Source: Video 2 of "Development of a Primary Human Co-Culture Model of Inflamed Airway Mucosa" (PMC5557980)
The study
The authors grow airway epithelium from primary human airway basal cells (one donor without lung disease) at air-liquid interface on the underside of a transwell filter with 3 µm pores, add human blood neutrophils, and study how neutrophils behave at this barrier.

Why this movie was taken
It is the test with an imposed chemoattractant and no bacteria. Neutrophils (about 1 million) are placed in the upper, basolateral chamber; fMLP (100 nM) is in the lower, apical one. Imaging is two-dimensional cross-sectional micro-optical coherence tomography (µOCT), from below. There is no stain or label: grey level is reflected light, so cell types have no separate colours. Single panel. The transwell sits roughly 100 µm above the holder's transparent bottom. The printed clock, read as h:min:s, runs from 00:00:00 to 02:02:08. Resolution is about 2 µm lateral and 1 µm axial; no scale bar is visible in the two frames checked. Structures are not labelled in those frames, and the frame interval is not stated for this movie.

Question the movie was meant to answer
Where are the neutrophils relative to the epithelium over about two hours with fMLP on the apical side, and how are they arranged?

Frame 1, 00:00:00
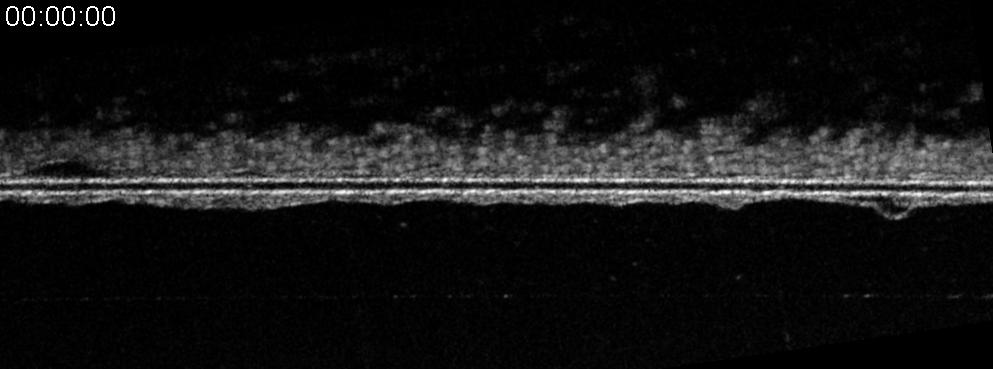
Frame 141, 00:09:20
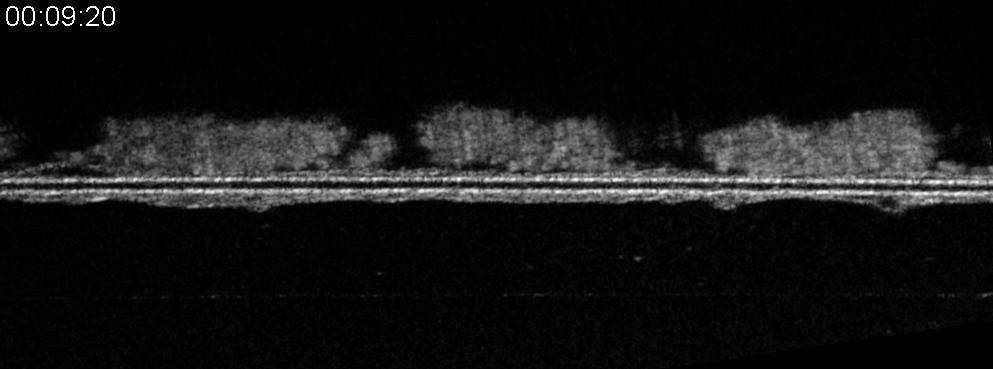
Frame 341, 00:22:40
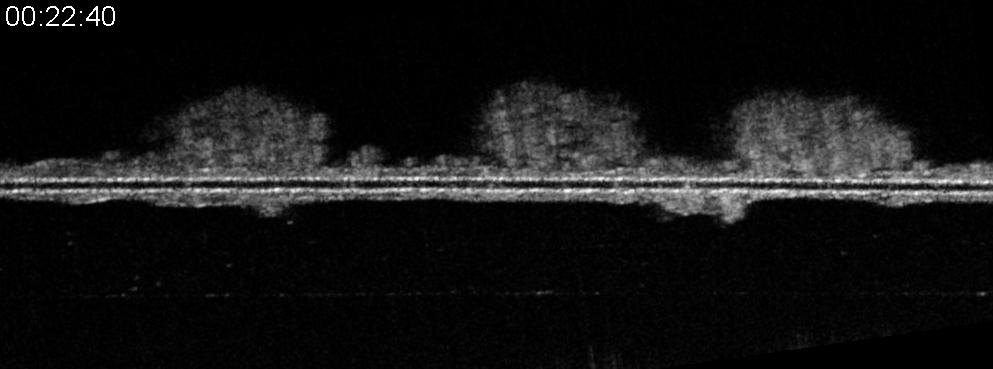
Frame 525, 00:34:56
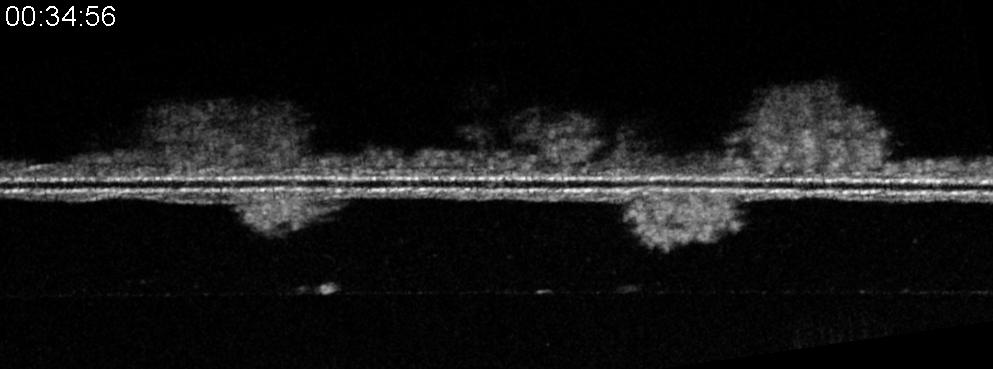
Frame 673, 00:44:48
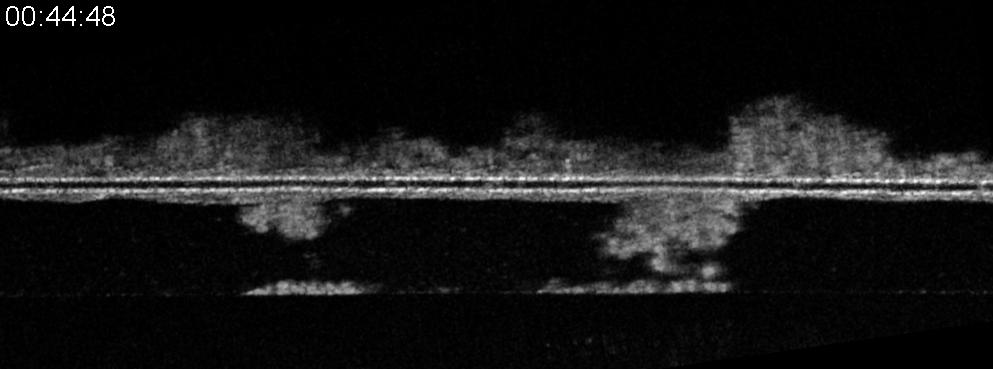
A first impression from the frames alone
Exits stay fixed for over 90 minutes and begin at or beside pre-existing epithelial bulges. Frames: the left mass grows from an early bulge; the larger one first thickens beside an early bulge and then engulfs it. Both sites remain in nearly the same place to the end, while most of the sheet never carries a mass. Known: neutrophils in other epithelia tend to reuse breaches. Inference: bulges may mark weak junctions, cells about to be shed or locally altered epithelium, or pioneer neutrophils may have made lasting openings. Another bulge did not become an exit, so the association could be chance.

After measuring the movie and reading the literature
Neutrophils leave at fixed spots, bulges unproven
In two movies, four large clumps of neutrophils came through a cultured human airway lining at spots that stayed put for about an hour and a half or more, but small bumps seen beforehand did not reliably predict those spots.

What speaks against the finding comes first. The bulge link fails the tests that could be run, and use of the exits 'for over 90 minutes' is not shown; only the attached masses are fixed for that long. Tests for open junctions, cell type or flow through a site need stains or volumes and cannot be run here.

Neutrophils cross this airway sheet at few places. In Video 2, both large masses (2 of 2) are unbroken objects from 22-27 min to the end, while the filter moves less than a pixel sideways. The left centre has SD 5.3 px. The right is looser (SD 9.8, range 59.5 px), since it broadens and later shows two legs. About a quarter of the section is ever occupied at root level. Video 4, with bacteria, gives 2 of 2 large masses fixed to the end, but also several small protrusions lasting only minutes. The fixed-site claim is therefore 4 of 4 large masses, not every exit. Video 3 agrees in projection; Videos 5 and 6 cannot decide.

Cells first collect on the floor below the masses, so these are early exits. After about 60-70 min the floor cover beneath them stops rising while it rises elsewhere, and attached area is steady. Saturation, crawling or neighbouring planes could explain that, as could adhesion of old cells without new crossing.

The bulges are a poor guide. The left one is under 3 px proud at time zero, then grows and moves 20 px after neutrophils were added; it may be the first arrivals. On the right a true bump joins the exit, but outgrowth about 63 px away appears with it or slightly earlier. The largest bump sinks and never becomes an exit. One of 3 starting points lies on a bump; random placement does as well in 13% of draws, and 27% in Video 4, where 0 of 2 large masses start on one and one starts in a thin place. One late, small Video 4 protrusion does lie near a bump. The numbers are too small to exclude a weak bias.

The source paper shows the masses in Fig. 2D and describes attached clusters, but the passages read do not name fixed sites or bumps (Figs 1, 3, 4). The laboratory's earlier T84 paper already says that neutrophils appear to follow each other once distinct areas are breached. Bump-like exit hotspots are known in endothelium, at another scale.

Conclusion: fixed large exit masses are real and known in kind; the measurement in airway cells is a small addition. That bulges mark the exits is not supported.

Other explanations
1. Pre-existing bumps mark weak spots. For: 1 of 3 Video 2 starting points is on a bump, one starts beside a low lip, and a late small Video 4 site lies near a bump. Against: p=0.13 and 0.27, silent bumps including the largest, and one Video 4 mass starting in a thin place (11th percentile). About 12%.
2. The left early bulge is arriving neutrophils. For: growth and 20 px shift after addition, running into the mass. Against: a faint lip at t=0 and no cell label. About 60% for that one site; untested.
3. Adhesion alone holds old cells in place after about 60 min. For: attached area and floor cover below are roughly steady. Against: masses change shape and total floor cover rises, though possibly from other planes. About 45% for the late period.
4. Basolateral clumps dictate position. The left exit lies under a clump's right edge, the right exit in a gap between two clumps, so no simple rule; not tested further. About 20%.
5. Drift or splice artefact: excluded for fixity by a check and unbroken tracks in a check.

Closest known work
Nearest: PMC5377939 (opened), same laboratory, µOCT and fMLP on T84 intestinal cells: groups 'seemingly to follow each other once the barrier is breached at the distinct areas', staying attached, with other regions largely undisturbed. Same: focal crossing at shared breaches. Left as new: only a measurement of fixity in primary airway (4 of 4 large masses) and a negative, low-power bump test.
PMC7406857 (opened): large clusters on RSV-infected nasal epithelium, said to suggest localised migration; no site tracking in passages read.
PMC8437435 (opened): junctional membrane protrusions as exit hotspots, in endothelium and at subcellular scale.
PMC6456621 (abstract opening in search only): preferred extravasation sites in vessels.

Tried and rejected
Drift as cause of fixity: rejected. Preset windows as cause of fixity: rejected for whole masses by window-free tracking, although the right mass then ranges over 59.5 px. Bump prediction by two thresholds and local depth: no better than chance. First-to-late 3D silhouettes: r about 0.05 (Video 3) and 0.03 (Video 5), but Video 3 shifts early and columns overlap in projection, so not counted. Video 5 as a repeat: dropped, null up to 0.55. Steady use of exits to the end: floor cover below them gives no support after about 60-70 min. Depth trace fails inside the dark dome at x about 860-890; outer depth used instead.

